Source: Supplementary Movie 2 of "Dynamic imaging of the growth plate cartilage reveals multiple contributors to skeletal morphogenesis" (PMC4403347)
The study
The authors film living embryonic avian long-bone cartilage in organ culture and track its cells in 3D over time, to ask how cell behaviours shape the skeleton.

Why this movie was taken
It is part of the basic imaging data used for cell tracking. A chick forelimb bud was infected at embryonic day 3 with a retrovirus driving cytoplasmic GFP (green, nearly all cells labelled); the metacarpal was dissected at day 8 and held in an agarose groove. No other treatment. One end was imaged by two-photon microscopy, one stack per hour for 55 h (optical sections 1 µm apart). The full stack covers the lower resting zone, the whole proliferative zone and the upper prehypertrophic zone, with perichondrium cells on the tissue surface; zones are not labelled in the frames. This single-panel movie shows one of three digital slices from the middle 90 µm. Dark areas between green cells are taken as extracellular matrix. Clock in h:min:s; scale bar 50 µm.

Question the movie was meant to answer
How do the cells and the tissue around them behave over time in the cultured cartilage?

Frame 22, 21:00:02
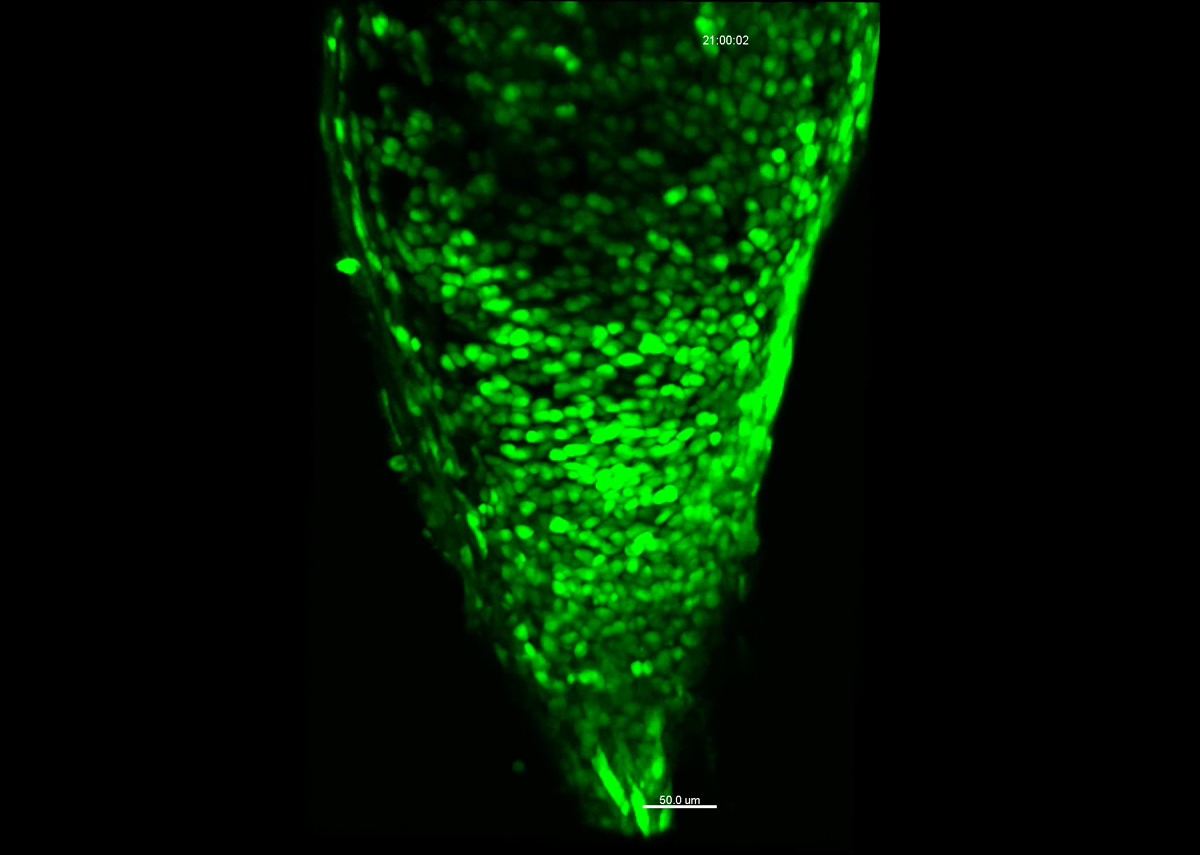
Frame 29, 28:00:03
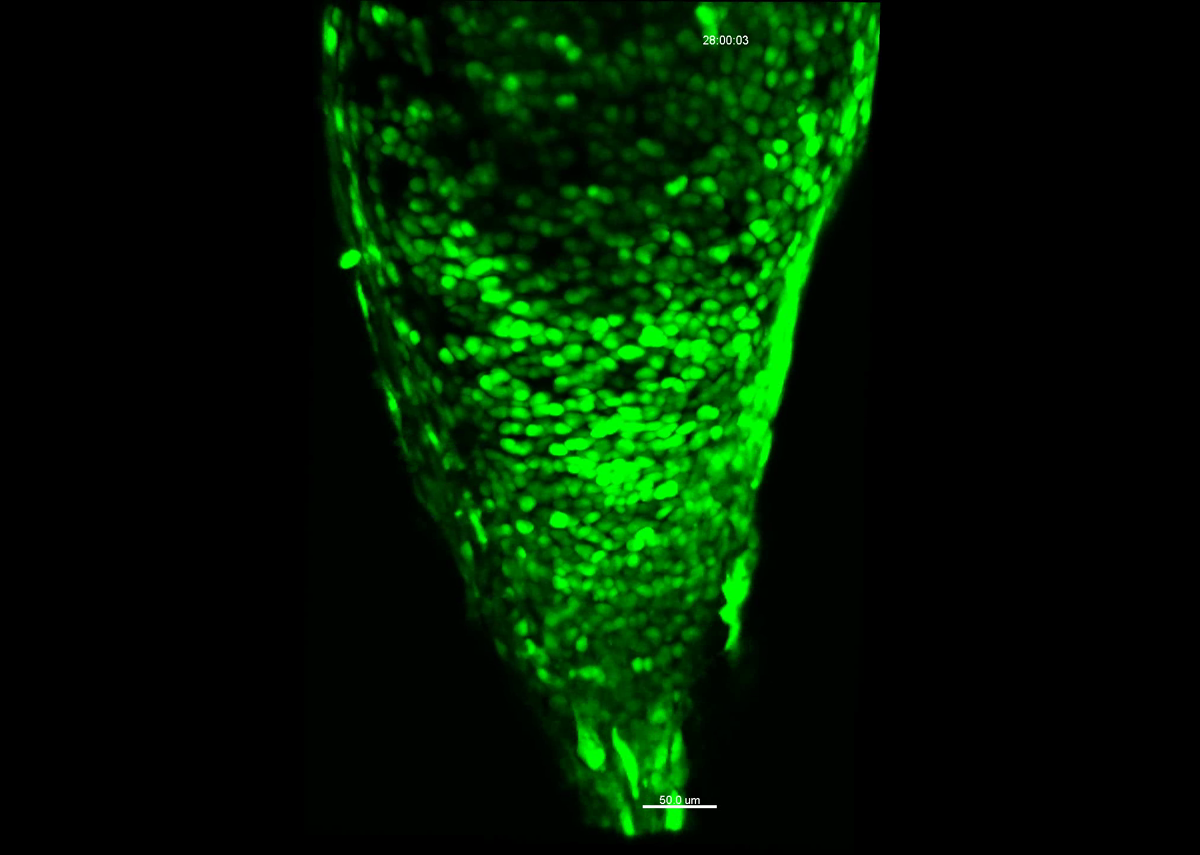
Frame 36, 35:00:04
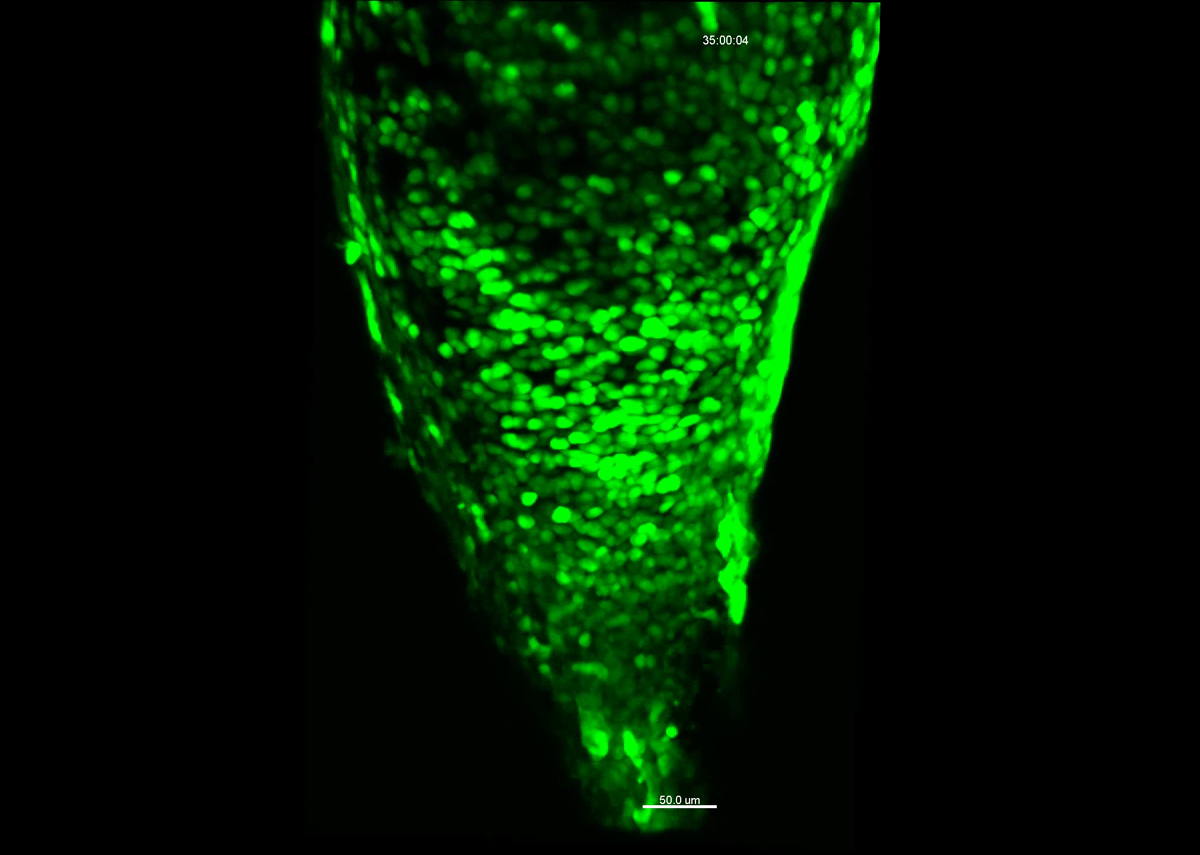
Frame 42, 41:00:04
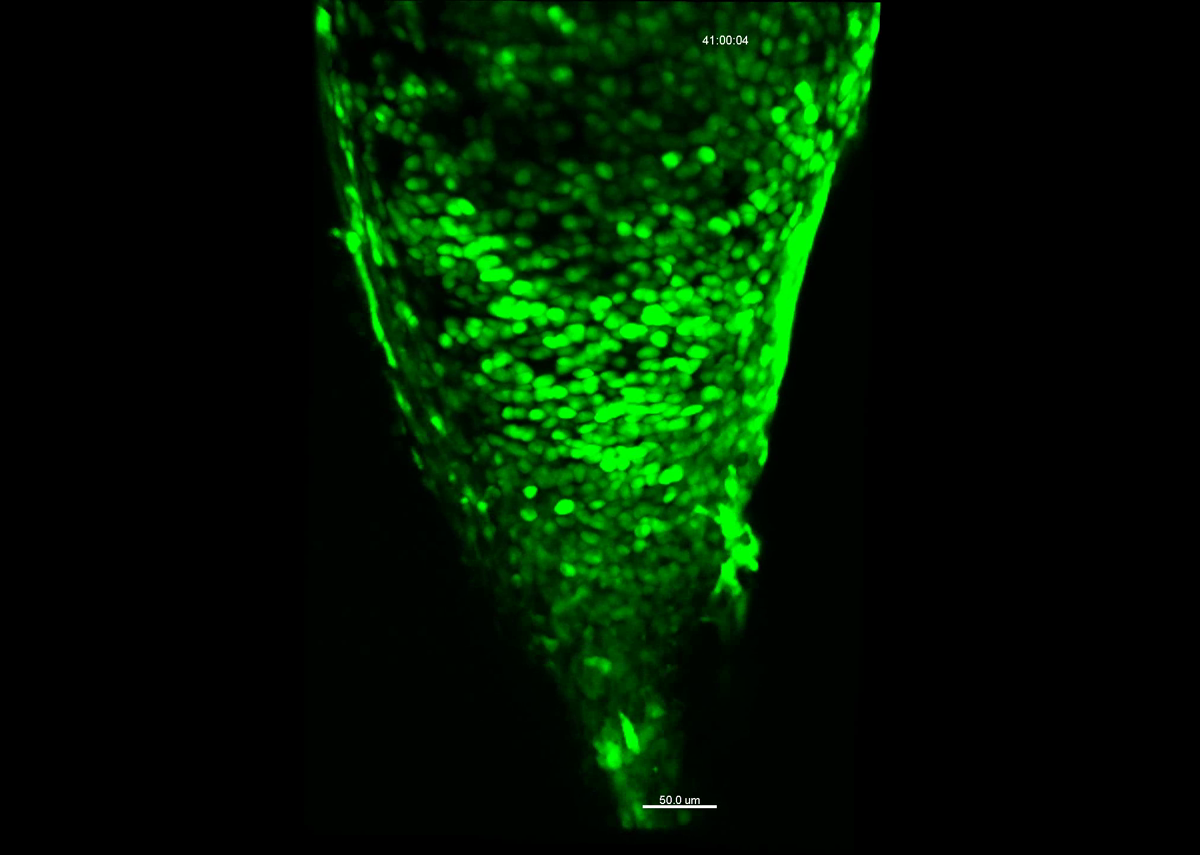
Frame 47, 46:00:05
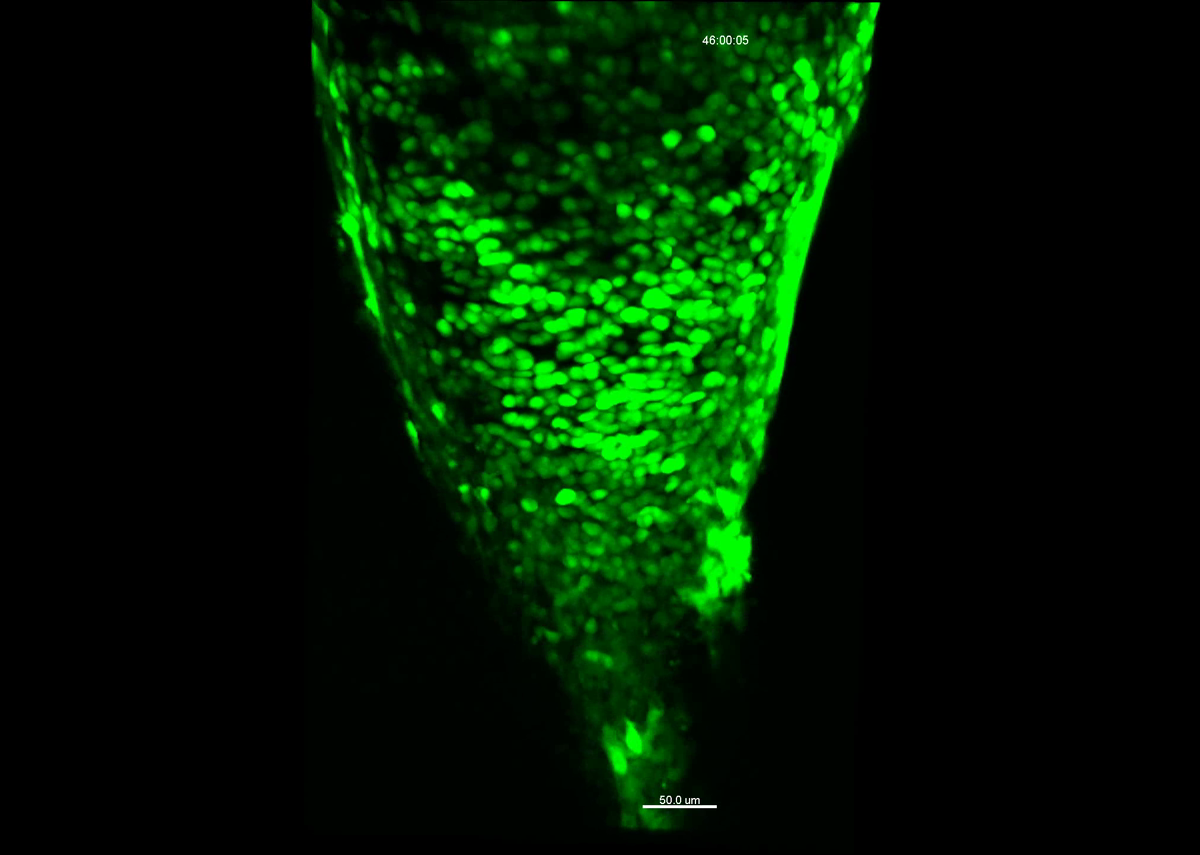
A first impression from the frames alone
Sister chondrocytes stay side by side for up to 40 h without stacking. Earlier notes, using the companion movie: eight marked pairs divide across the bone between 15 and 50 h and remain within about 30° of transverse at 55 h. Here the pair from 18 h becomes two-lobed and keeps a nearly transverse line. Established: growth plate columns are commonly explained by sisters pivoting after transverse division. Inference: at this stage, division may widen or fill layers while columns form later, or rarely, or by another route. Pivoting may also be blocked by tight packing or slow matrix growth in culture. Late pairs have had little time to turn.

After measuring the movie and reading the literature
Sister cartilage cells stay side by side
In one cultured embryonic chick bone, all eight pairs of dividing cells marked by the authors stayed side by side across the bone instead of stacking, five of them for 30 to 40 hours, and the source paper had already measured and discussed this.

Cartilage cells in a growth plate usually divide across the bone. The textbook idea is that the two daughters then swing round to stack along it. The reader noticed that in this cultured chick metacarpal the daughters seem not to stack.

What the movie alone cannot show comes first. The pair said to become two-lobed at 18 h has no clear dip at that time; it appears 20 h or more later. One of the eight marked pairs already looks double before its marked split, is unequally bright, and starts unusually far apart, so it may not be a true sister pair. Contact between sisters and mitosis itself cannot be tested with this label at one frame per hour.

I followed the authors' markers in the companion division movie, which registers onto the main movie. All eight pairs end within 26 degrees of transverse and none stacks; without the doubtful pair it is seven of seven. Five of the eight were followed for 30-40 h, the others for 5-16 h. Two pairs did tilt, to 21 and 26 degrees, and seven of eight moved slightly apart. A projected angle can only exaggerate the tilt out of the transverse plane, if image vertical is the bone axis, so these pairs are not secretly stacked in depth.

As a control I measured 13 pairs of nearby non-sisters: none turned more than 31 degrees. Lack of large turns is therefore general among these neighbours, not special to sisters. In quail, seven of eight pairs end below 30 degrees, but over 12 h or less and with transient excursions to 35-38 degrees in three; the eighth is steep from the start.

The source paper reports the finding outright: 17 divisions measured in 3D, angle and distance plotted for up to about 50 h, rearrangement in about 10%, and a discussion of a short window, earlier rank formation and later restriction of movement. A small inconsistency is a supplementary trace ending near 43 degrees where the legend says all are below 30.

Later work disagrees on how common pivoting is. The same group filmed pivots in chick metacarpal explants; neonatal mouse cells mostly rotate within four hours; in late embryonic mouse fewer than a fifth of doublets are stacked. The claim here is limited to one chick specimen over 55 h, with brief quail support. The cause, whether stage, culture, packing or matrix, is untested. The finding is real in outline and already published by the movie's authors.

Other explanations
1. Culture or mounting slows pivoting (about 20%). For: no uncultured matched clones. Against: pivots occur in the same group's metacarpal explants; neonatal mouse explant cells mostly rotate within 4 h. Not testable here.
2. Window too short as main cause (about 20%). For: 3/8 chick pairs have 16 h or less and all quail pairs 12 h or less; two chick pairs are slowly tilting; authors raise it. Against: 5/8 chick pairs have 30-40 h.
3. Marker selection or false sisters (about 10% as main cause). For: markers are the authors', 1/8 pairs looks double before its marked split, and side-by-side splits are the easiest to mark. Against: quail nuclear label gives transverse divisions too.
4. Rotation hidden in depth (<5%): excluded by the geometry and by the paper's 3D angle.
5. Tight packing or slow matrix blocks pivoting: untested; the authors suggest restriction by a later microenvironment. These overlap with the main reading and are not exclusive.

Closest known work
PMC4403347 (source, opened): nearest. Same movies, same cells, same result and mostly the same explanations. Nothing substantive is left as new; I add only the projected control on non-sister pairs and the doubt over one marked pair.
PMC5634781 (opened): same group, chick metacarpal live imaging. Same: transverse division, sisters in contact at 10 h. Differs: full pivots of doublets, partial pivot after a followed division; rearrangement in 7/18 doublets with Fzd7-dPDB and 35% with DVL2-dPDZ.
PMC11509684 (opened): E18.5 mouse clones, under 20% of doublets stacked, clusters across the bone; static and mouse.
PMC10444880 (opened): neonatal mouse fibula explants, 81% normal rotation, mostly within 4 h; fails without alpha-parvin. Opposite outcome at a later stage.
PMC10712895, PMC6794761: search abstracts only.

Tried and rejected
Detecting sister splitting from the raw main movie by valley depth: too little contrast in most pairs, so it neither confirms nor refutes division times. Passive stretch as cause of the residual tilt: too small. Hidden rotation in depth: rejected by geometry. Non-sister control: run; shows general absence of large turns, not something special to sisters. Contact area, mitotic figures and uncultured clones: cannot be tested with these movies.

